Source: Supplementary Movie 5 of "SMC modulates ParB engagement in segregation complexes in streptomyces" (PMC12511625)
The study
The authors use Streptomyces venezuelae, a filamentous, spore-forming bacterium, to test whether the condensin SMC affects complexes of the chromosome segregation protein ParB. They compare strains with and without SMC by time-lapse and other methods.

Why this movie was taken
It follows the cell division protein FtsZ during sporogenic development in a strain lacking SMC (Δsmc ftsZ-ypet, TM004); a companion movie shows the strain with SMC. FtsZ-YPet fluorescence (yellow), which marks Z-rings, is overlaid on phase contrast (grey). ParB is not labelled here. Single panel, live hyphae growing in a microfluidic chamber at 30 °C. The printed clock runs from -30 to 210 min over 25 frames, which fits one frame every 10 min. Time 0 is probably when the analysed hypha stops growing, as in the paper's other time-lapses. A scale bar is drawn; the related figure appears to give 1 µm, but its length is not stated for the movie.

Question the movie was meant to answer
Without SMC, where is the FtsZ signal in the hyphae, and how does its pattern change over time relative to growth arrest?

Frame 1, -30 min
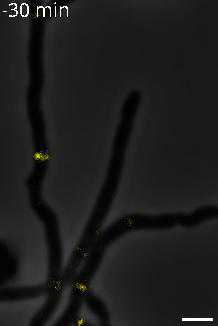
These Streptomyces venezuelae hyphae are still in a pre-sporulation state, with FtsZ assembled at only a few isolated sites. Each hypha is a long tube that shares its cytoplasm among many chromosome copies. In other work, such hyphae extend at their tips through polar wall synthesis, while FtsZ, a tubulin-like GTPase, builds occasional rings that place widely spaced cross-walls and leave the compartments joined. On sporulation, extension stops, FtsZ rises, and a regular ladder of Z-rings guides near-synchronous septation into single-chromosome spores. Chromosomes must be segregated and compacted at the same time, which involves ParB complexes at the origins and the condensin SMC. This strain lacks SMC, so the movie tests whether FtsZ still forms that ladder, with what spacing, and when relative to growth arrest.

Here FtsZ-YPet forms one strong band across the left hypha and weaker patches near the crowded base where hyphae meet or branch; these are probably vegetative cross-wall sites, though one frame cannot show whether septa are forming. The central hypha, whose free tip makes it the likely one being analysed, has almost no signal along its distal length and only faint patches near its base. If time 0 marks arrest, it should still be elongating, which later frames can test.

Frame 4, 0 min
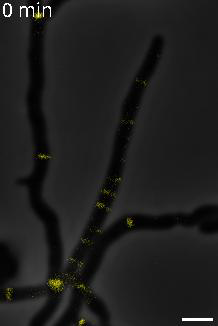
The central hypha is switching from growth to sporulation, and the two overlap: FtsZ begins assembling along it while its tip is still extending. The tip advanced almost two scale-bar lengths, confirming the earlier expectation, but its last 10-minute step was about half the previous ones, fitting approaching arrest at time 0. FtsZ-YPet bands appeared first in the basal half, grew more numerous, and by now include two in the distal half. They are faint and unevenly spaced, with long gaps toward the tip, so this is a nascent ladder. Probably rising FtsZ levels are letting filaments nucleate at many sites before they are stabilised. SMC is evidently not needed to start this assembly.

Neighbouring hyphae still look vegetative. In the left one, the strong band narrowed and dimmed, probably as a cross-wall ring matures or disassembles, while a side branch emerges nearby. Other isolated sites, especially at the base, gained FtsZ.

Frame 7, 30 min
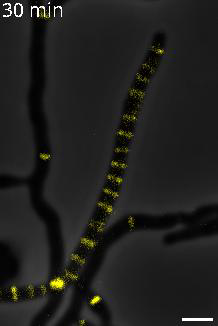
The central hypha has stopped elongating and is converting its sparse FtsZ bands into a near-continuous sporulation ladder. Its tip has barely moved since 0 min, supporting that time as growth arrest. FtsZ-YPet filled the distal half first, then the sub-tip region and the middle, while diffuse basal patches sharpened into bands. About 15 now lie roughly half a scale bar apart, with less regular spacing toward the tip. FtsZ filaments are probably bundling and stabilising at chosen sites as FtsZ levels rise; in other work SepF and the dynamin-like proteins support this step. Thus, without SMC, FtsZ can still form a ladder within about 30 min of arrest. No constriction is visible yet.

The adjoining basal hypha, perhaps a continuation of this one, also gains bands, so sporulation reaches beyond the central segment. The left hypha instead keeps one isolated ring while its side branch lengthens, indicating vegetative growth and a hypha-specific switch.

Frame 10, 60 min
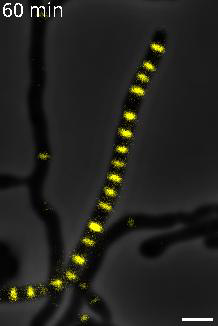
The arrested central hypha is now maturing the sporulation ladder, adding FtsZ to sites already chosen rather than making new ones. Its tip stays put, and the 15 bands present at 30 min keep their positions while FtsZ-YPet becomes brighter and more compact at each. The bands strengthened first in the basal half, then along nearly the whole hypha by 50 min. Probably rising FtsZ levels and lateral bundling turn loose filaments into stable Z-rings.

Early placement is therefore retained: spacing still varies about twofold, with a wide gap below the four tip-most rings. Losing SMC need not explain this, because the hypha with SMC in the companion movie spaces its rings just as variably at the same stage. The hyphal outline shows no clear constriction.

In the adjoining basal hypha, two bands strengthen while one between them and the junction fades, so not every site stabilises. Isolated rings in neighbouring hyphae dim, and one neighbour's swollen tip keeps advancing, consistent with vegetative growth.

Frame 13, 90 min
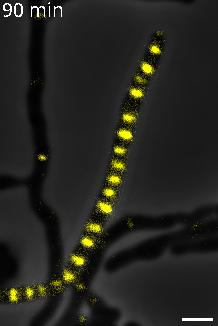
The sporulating hypha is now selecting among its Z-rings as well as strengthening them. The third ring from the tip faded by 70 min and stayed faint, while the rings flanking it remained strong. Its FtsZ was probably lost to those neighbours, which draw on the same subunit pool, though a weak local anchor could also explain it. If it fails to recover, it may leave a compartment about twice the usual length. This qualifies my 60 min note: ring positions hold, but not every early site persists.

Elsewhere the ladder is kept, with no new sites between its rings. Weaker basal rings caught up, making the ladder more even there, whereas the band at the junction dwindled. Faint FtsZ-YPet between rings and at the tip suggests a larger unassembled pool. The tip-most ring looks narrower, but the outline shows no clear constriction, so septation is unproven.

The neighbour's tip advanced roughly one scale-bar length, still growing vegetatively.

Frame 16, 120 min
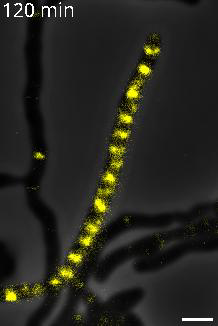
The ladder keeps its positions but is becoming uneven again, as FtsZ stays mobile between rings and the surrounding pool. Most sites hold up to 110 min, yet FtsZ-YPet already strays off the ladder then: a weak spot appears between the first two rings, and a one-sided spot sits in the gap below the fourth ring, faintly persisting at 120 min. By 120 min several mid-ladder rings are dimmer and more diffuse, most clearly the one just tipward of the bright ring at mid-hypha, and the haze between rings has grown. Subunits are probably leaving weaker rings faster than they rejoin, though slight defocus could add blur. The faded third ring brightened at 110 min and then faded again, so its site still recruits FtsZ without holding it.

Two earlier readings need correcting: the junction band recovered and persists, and the tip-most ring now spans the hypha as two lateral spots, so its narrowness was not closure.

In the adjoining basal hypha, one strong ring dispersed within 10 min while its neighbour stayed bright. In other work, sporulation Z-rings disassemble after about 1.5-2 h (PMC4852455, PMC8748795), so this could be normal turnover or instability; a smooth outline cannot tell them apart, because cross-walls can form inside it.

One right-hand neighbour has slowed sharply and gained faint FtsZ patches, probably approaching its own switch, while the hypha below it keeps extending.

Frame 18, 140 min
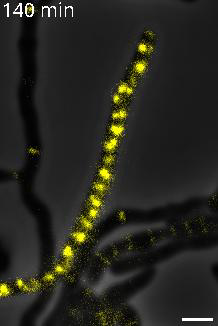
FtsZ keeps redistributing along the sporulating hypha. Several mid-ladder rings that had dimmed regained FtsZ-YPet, so their fading was exchange rather than permanent loss. Two adjacent mid-hypha rings swapped: one dimmed as the other brightened at 130 min, then the reverse. The bright mid-hypha ring dimmed by 140 min, and a new band appeared just basal to it, in a former gap. A one-sided spot also formed again beside the fourth site, now on the opposite flank from the one at 110-120 min, so this gap attracts FtsZ repeatedly without building a full ring. FtsZ is probably trading places over short distances, perhaps through oblique or spiral filaments, as the slanted trail in the adjoining basal hypha suggests. Whether SMC loss causes this needs comparison with the companion strain. No constriction of the outline is visible.

The slowed right-hand neighbour, whose tip barely advanced, has turned its few patches into a row of faint bands, so it is probably entering sporulation. The hypha just below it keeps extending and shows almost no FtsZ, again linking ladder assembly to growth arrest.

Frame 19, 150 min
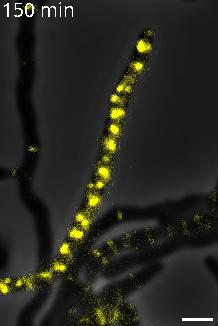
FtsZ in the sporulating hypha is withdrawing from one of the off-ladder assemblies and concentrating back at established sites. The band that appeared at 140 min just basal to the mid-hypha ring has gone, while the rings on either side of it brightened. It was therefore a transient assembly whose subunits probably returned to those rings. The 140 min one-sided spot behaves differently: it persists and brightens as the adjacent fourth ring dims, consistent with local FtsZ exchange. The third site remains diffuse.

Several basal rings now appear as paired or elongated spots across the hypha, the expected edge-on view of an open ring. With the outline still smooth, FtsZ has condensed 150 min after arrest without visible constriction.

The right-hand neighbour's faint bands have sharpened into a more distinct row, strengthening the case that it is entering sporulation. FtsZ-YPet also forms brighter bands in the crowded base, while a nearby tip with little FtsZ keeps extending.

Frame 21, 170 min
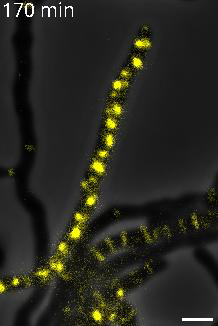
In the arrested hypha, FtsZ is still being redistributed, and it now occupies less of the hyphal width. The rings' signal spanned about two-thirds of that width at 120 min and spans about half by 170 min, while the outline stays as wide as before. Some rings may be narrowing around ingrowing septa, or FtsZ may be gathering on one side; phase contrast cannot show a cross-wall inside a smooth outline. Total FtsZ-YPet along the hypha has also begun to fall.

The one-sided spot beside the fourth site, still bright at 160 min, has nearly gone while the fourth ring strengthened. So my 150 min view that the spot persists was premature: it too was transient, and its subunits probably rejoined that ring. At mid-hypha, the ring just basal to the brightest one dispersed by 160 min and left two weak side spots, while the weak band tipward of it gained FtsZ-YPet. The fifth ring has shrunk from a full-width band to a one-sided focus, probably a partial arc. The tip-most ring again shows two lobes, so it appears open.

The right-hand neighbour now builds its own ladder of faint, full-width bands, a younger stage than the central hypha's compact foci. FtsZ also condenses into bright foci at the crowded base, whereas isolated vegetative rings dim and a nearby FtsZ-poor tip keeps extending.

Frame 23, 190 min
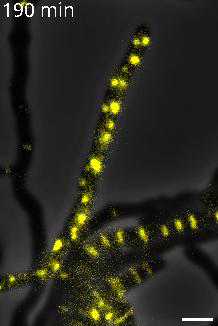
FtsZ is now condensing into a clear ladder in the right-hand neighbour, while the older ladder in the central hypha keeps reshuffling. The neighbour's faint bands sharpened together within 20 min into brighter, compact bands, and a weak intermediate band disappeared, probably absorbed by adjacent sites as filaments bundled. Because this hypha also lacks SMC, orderly early condensation does not require SMC; the later instability seen centrally is a separate question.

In the central hypha, the weak band tipward of the brightest ring dispersed by 180 min. FtsZ-YPet just basal to that ring spread into a slanted haze, then cleared to one weak spot, widening the gaps around it. The fifth ring regained a weak opposite spot, so my partial-arc reading describes at most a passing state. The first and fourth rings also show paired spots, suggesting they remain open, and no constriction is visible.

A short basal hypha traded one bright focus for faint bands, possibly an early ladder.

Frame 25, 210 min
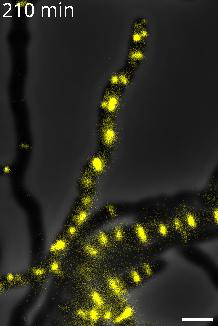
The central hypha ends the movie still losing FtsZ sites, and it has also changed shape. Only gently curved at 190 min, it bent sharply near the fourth ring by 200 min and follows a shallow zigzag by 210 min. Early septa could make hinges in the wall, or pressure from growing neighbours could bend it; without a septum marker, the bends do not prove division.

The third site has lost its last focus. The band basal to the fifth ring tightened, then vanished as the next ring brightened, probably by local subunit transfer. About 11 sites remain of the 14 earlier traced above the junction, and total FtsZ-YPet is about a quarter below its 150 min level. Neighbouring ladders still brighten, so this is not simply bleaching. Paired spots at the fourth ring still suggest an open ring.

In the right-hand neighbour, one ring dimmed slightly beside strengthening ones, but no site is lost. The short basal hypha sharpened its faint bands, supporting an early ladder.

So without SMC, FtsZ builds a ladder around growth arrest, and many of its sites last over 3 h while others drop out. The companion hypha with SMC also thins its ladder, from 16 sites to about 12 by this time, so SMC loss need not be the cause.

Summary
Streptomyces hyphae grow as multigenomic tubes. In other work, sporulation pairs growth arrest with a ladder of FtsZ rings that guides septation between segregated, compacted chromosomes. Here, without SMC, the central hypha was still extending at -30 min with only faint FtsZ near its base. Uneven bands appeared before its tip stopped at about 0 min, and roughly 15 sites formed a ladder by 30 min. These sites brightened in place until 60 min, probably as FtsZ levels rose and filaments bundled. From 70 min the third site weakened. Off-ladder spots appeared from 110 min, and by 120 min several rings were diffuse, with more FtsZ-YPet between them. Until 210 min FtsZ kept shifting among sites: some rings recovered, off-ladder assemblies came and went, and several original sites were lost. After 150 min the hypha's total FtsZ fell by about a quarter, and many bands shrank to compact, often off-centre spots. Paired spots suggest that some rings stayed open; the outline did not constrict, which does not exclude septa inside it. A right-hand neighbour slowed at about 100 min, gained faint FtsZ patches and built its own ladder from 140 min, while FtsZ-poor hyphae kept growing.

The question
Without SMC, FtsZ lies mainly in cross-bands along arrested hyphae, plus isolated sites in vegetative ones. Bands begin just before arrest (0 min), become a ladder by 30 min and are compact but unevenly spaced by 60 min. Later, FtsZ is partly diffuse or shifting (from 120 min), leaving fewer, wider-spaced sites at 210 min. The companion hypha with SMC shows its first bands at about 10 min, has a ladder by 30 min, spaces its rings just as variably, and also thins from 16 sites to about 12 by 210 min. The only obvious difference is an earlier start without SMC, but the companion's display hides faint signal, so that is not established. One fully followed hypha per strain cannot give typical timing; that needs many hyphae. Whether septa form is not shown here.

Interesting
First, the ladder coarsens. By 210 min, sites missing on either side of the seventh ring leave gaps about twice those at 60 min. Since the hypha with SMC also loses sites, this is probably not specific to SMC loss. Rings may compete for a shared FtsZ pool, some anchors may fail, or rings may disassemble once their septum is finished; in other work, Z-rings disappear about 1.5-2 h after forming (PMC4852455, PMC8748795). Site loss is clear; its cause is uncertain. FtsZ imaged together with a septum marker, plus FRAP, in both strains, could separate these ideas.

Second, sporulation timing differs between touching hyphae: the right-hand neighbour starts about 2 h later. This suggests each hypha has its own developmental switch rather than responding only to shared medium. I am fairly confident of the asynchrony, less of its cause. A WhiG- or WhiH-dependent promoter reporter, with c-di-GMP sensing, could test it, because c-di-GMP controls WhiG through RsiG (PMC8325347).

Third, the gently curved hypha becomes a zigzag at 200–210 min without visible constriction. Hidden septa may create hinges, or neighbours may push it. Another movie of the study makes hinges plausible: a hypha without SMC gains septal label from about 150 min inside a smooth outline and then bends. My confidence is low to moderate. A septum label in this FtsZ strain, and an isolated hypha to exclude crowding, would test it.

